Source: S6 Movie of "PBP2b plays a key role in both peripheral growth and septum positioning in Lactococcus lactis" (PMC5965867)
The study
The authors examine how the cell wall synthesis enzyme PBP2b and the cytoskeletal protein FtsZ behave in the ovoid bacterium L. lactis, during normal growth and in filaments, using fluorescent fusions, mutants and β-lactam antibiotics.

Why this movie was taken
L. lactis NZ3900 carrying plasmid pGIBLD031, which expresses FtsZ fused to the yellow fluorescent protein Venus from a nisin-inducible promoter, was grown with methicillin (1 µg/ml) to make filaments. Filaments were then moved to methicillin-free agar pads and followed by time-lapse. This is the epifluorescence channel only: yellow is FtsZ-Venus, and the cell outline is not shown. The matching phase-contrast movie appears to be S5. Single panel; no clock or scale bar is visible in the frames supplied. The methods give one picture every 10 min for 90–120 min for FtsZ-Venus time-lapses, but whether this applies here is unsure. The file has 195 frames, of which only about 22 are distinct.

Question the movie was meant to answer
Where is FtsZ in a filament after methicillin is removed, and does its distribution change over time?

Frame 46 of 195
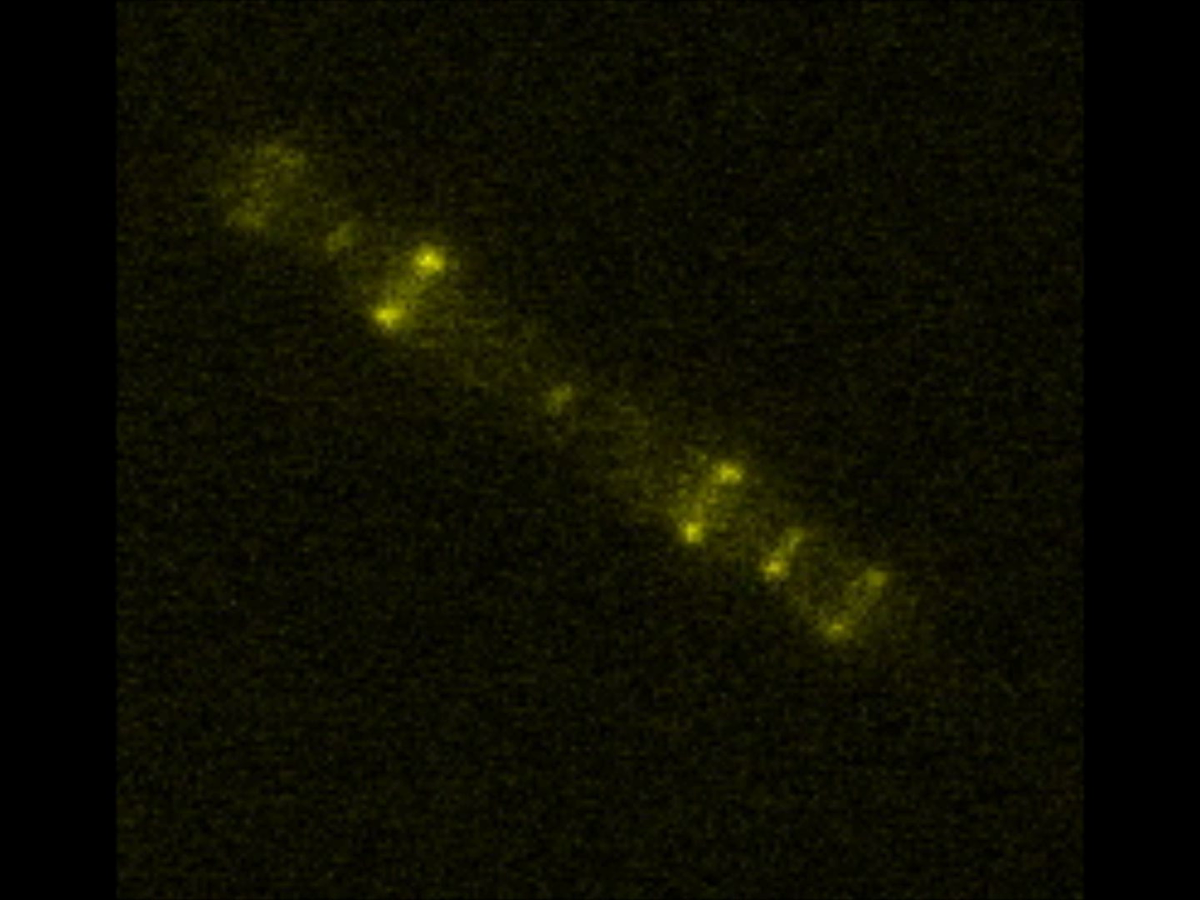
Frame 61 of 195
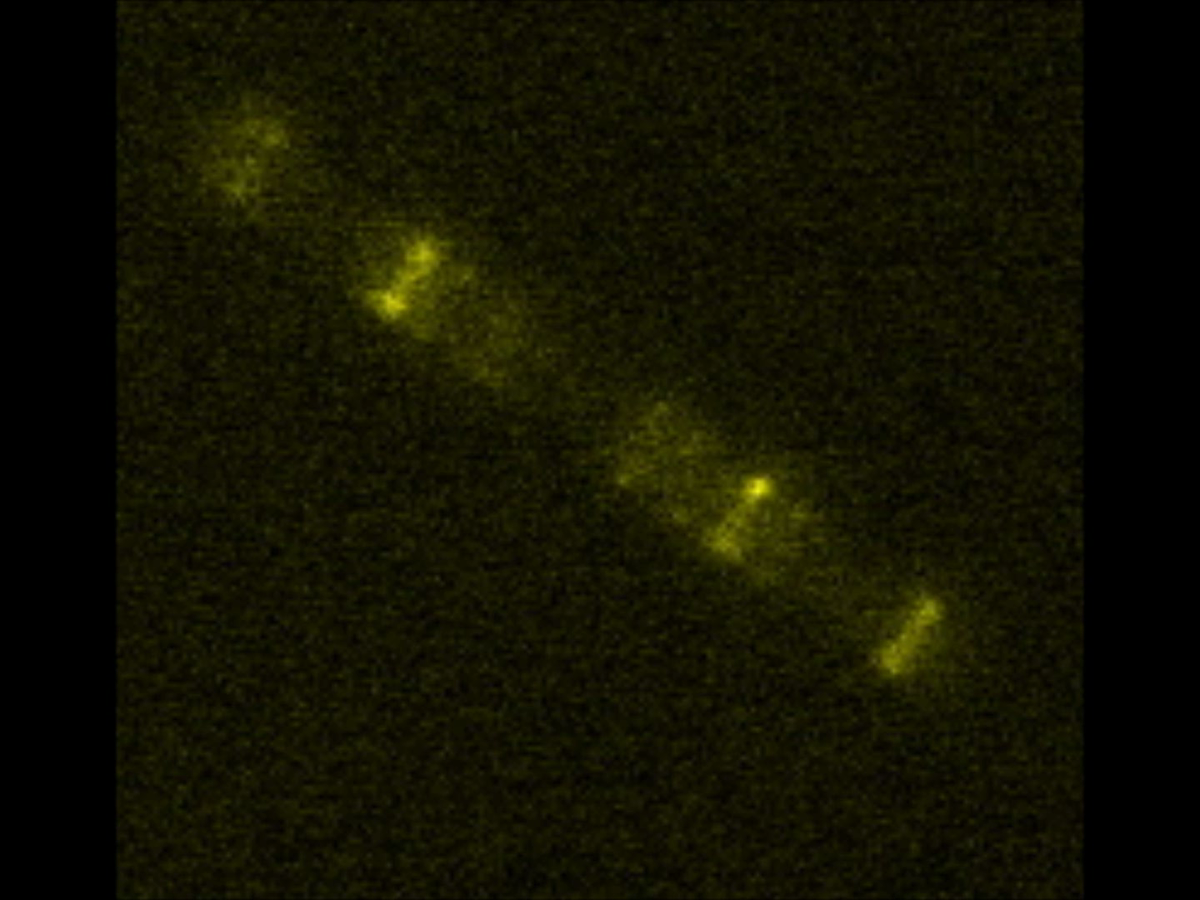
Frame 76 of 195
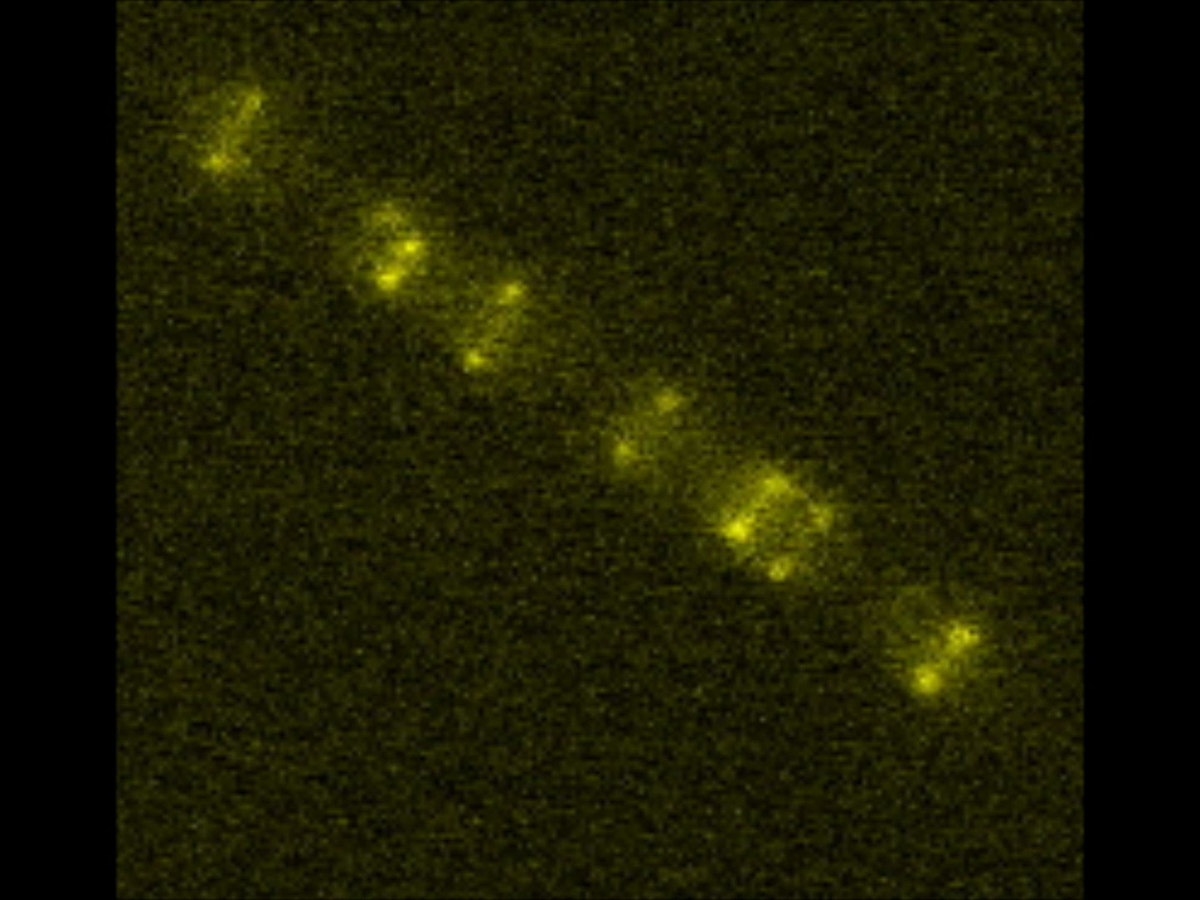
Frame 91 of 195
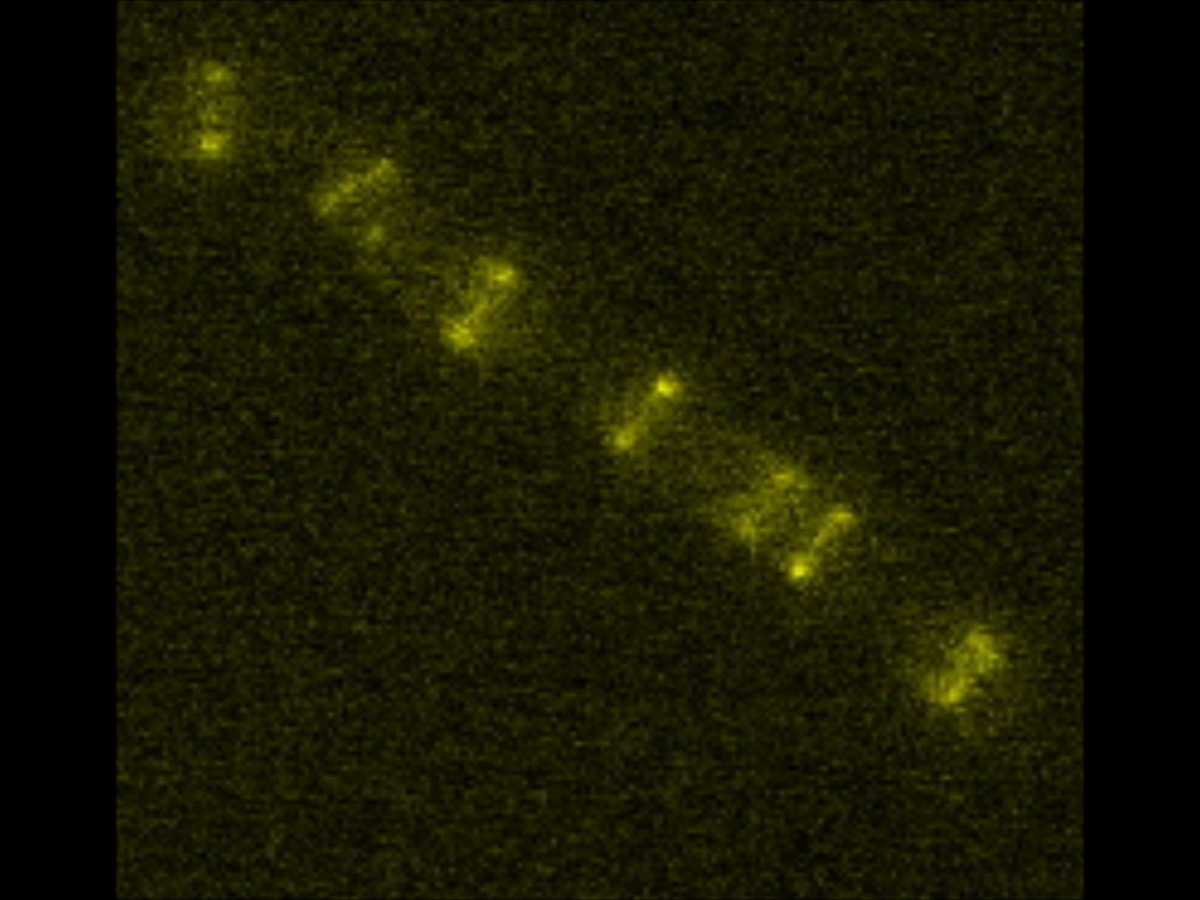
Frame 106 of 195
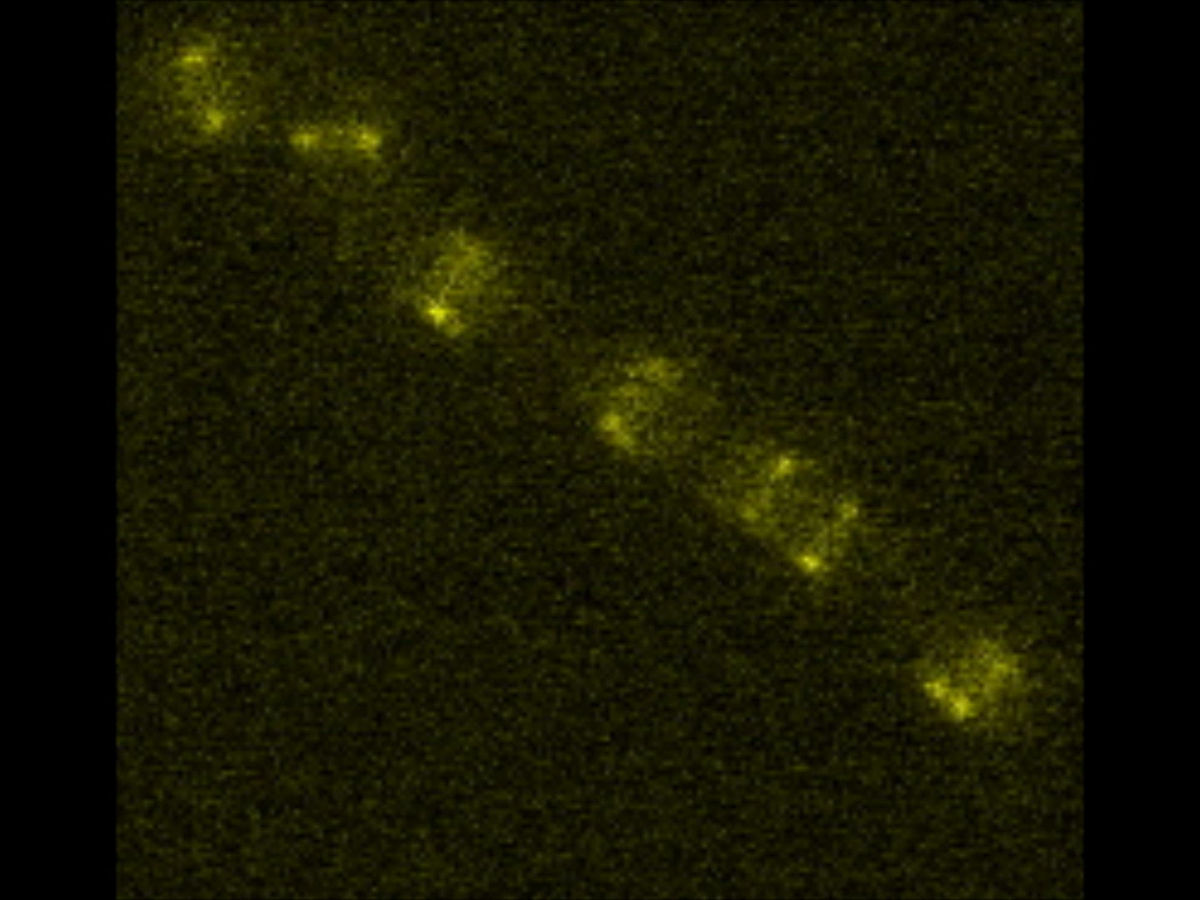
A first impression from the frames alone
Mirror-image sister rings have very different lifetimes, and one builds its neighbour long before it constricts. Seen: both inner flanking rings are present by frame 31 and well formed by frame 46. The one nearer the later bent end narrows by 76, is an axial remnant at 91 and is gone by 106. Its counterpart is still wide at 76, keeps paired spots through 121 and 136, and fades only around 151. Yet a second full-width ring stands on its outer side from 76, so two wide rings coexist a short distance apart over five pictures while the gap between them grows by very roughly half. Known: in ovococci, new rings usually mature as the parent ring constricts. Inference: new-ring assembly may run on its own clock (growth, chromosome state) without waiting for parent constriction. The delay may lie in septal synthesis at that site, for instance residual acylated penicillin-binding protein, rather than in FtsZ supply.

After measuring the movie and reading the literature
Twin division rings finish at different times
In one Lactococcus filament recovering from methicillin, two mirror-image division rings appeared together but one finished cutting about 40-50 minutes after the other, while the next rings formed around both at nearly the same time, as new rings normally do in this species before a division is complete.

What could not be tested comes first: there is no septal-wall, PBP2x or nucleoid marker, only one mirror-sister pair, and no measurement of sister spread in untreated cells. The cause of the difference is therefore open.

The movie follows one methicillin-made filament whose three FtsZ sites divide after drug removal. Each outer site leaves an inner ring, and these two sisters become the division sites of the two middle cells. In this pair (1 of 1) the observation holds. Both are present by 20-30 min with similar widths. The left narrows from 85 to 61 px by 50 min, is an axial remnant at 60 min and gone at 70 min. The right narrows only from 83 to 61 px by 90 min and its cells separate at 110-120 min. By FtsZ the difference is at least 30 min; using the later outline it is about 40-50 min, though the two end points are not judged in the same way. The preceding division was only slightly later on that side.

Fluorescence is offset about 40 px from phase. After correction the persistent ring sits on the neck and the second band on a later neck of its own, so they are a parent and its outer daughter. Their gap grows by about 80%. The parent outline exceeds the cell's general waist only at 60-80 min, so the neighbour precedes visible constriction by 10-30 min, not by a long time. The early site also has both daughters by 50 min.

This schedule is normal. In 3 of 3 profiled untreated cells, daughter rings appear from 20-40 min and coexist with the median ring until about 80 min. One S8 cell keeps a widening doublet from 50 to 100 min. Pneumococcal nascent rings also leave mature septa early. That ring birth does not wait for parent closure is supported here but known.

What is left is the unequal finish of mirror sites. The opened reversion figures stop early or draw symmetry. It is best read as variation in septation. Residual blocked PBP2x, chromosome state and ring position cannot be told apart; the near-normal previous division on the slow side counts mildly against residual drug.

A more novel reading is not excluded. At the late site 2 of 2 daughters start necking while the parent is unfinished, whereas the paper says newborns wait. Against it, the one daughter scorable at the early site necks after parent FtsZ has gone, and the S8 doublet cannot be assigned a parent. A septal-wall label with a membrane dye in many filaments and untreated cells would decide it.

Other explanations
The tilted-ring, scaling and registration rivals were tested; causes 1 and 2 were not testable. They concern why the late site is slow, so can be true together with the best explanation.
1. Residual acylated PBP2x at the late site (about 10%). For: methicillin history. Against: the same half finished the previous division within about one picture of its sister.
2. Geometry or chromosome state (about 25%). For: at 50 min the early ring was about 105 px and the late one about 125 px from the outer pole in 325 px cells. No nucleoid label.
3. One tilted ring or helix (<5%). Against: gap grows 80% and each band gets a neck.
4. Focus, bleaching or display scaling (<5%). Against: phase outlines show the late division independently. Limits fluorescence after 90 min.
5. Channel offset misassigning the neck (<5%): offset measured and corrected.
6. Chain bending speeding the early separation (about 15% contribution). Against as sole cause: FtsZ was already narrow at 50 min, before the bend.

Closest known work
PMC5965867 (source, passages and figures opened): same ring order and same long coexistence of parent and daughter rings in untreated cells. What is left: the 30-50 min difference in finishing between one pair of mirror sites, not described in what I read. PMC6386697 (passages opened): pneumococcal nascent FtsZ rings move out of mature septa early, start at about equal diameter, and form asynchronously on the two sides in about 50% of cells. Same: new rings do not wait for closure. Differs: species, no filament recovery, and asynchrony of birth at one site rather than completion between sister sites. PMC8687745 and PMC5696345: abstract openings only, related only. Two searches for asynchrony after filamentation gave no match.

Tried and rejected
Uncorrected overlay suggested that the neck lay between the two wide rings, both being daughters of an unseen parent; rejected by the repeated -40 px offset. Global phase-fluorescence correlation matched picture order for 12 of 13 pictures (the 100 min one was best matched to the 90 min phase picture). Curved-axis widths of the left cell at 60-70 min were not used because of the bend. The S8 doublet was not separated by the peak finder at 40 min, so its start is taken as 50 min. An early reading that the neighbour ring forms long before any constriction was narrowed to 10-30 min.

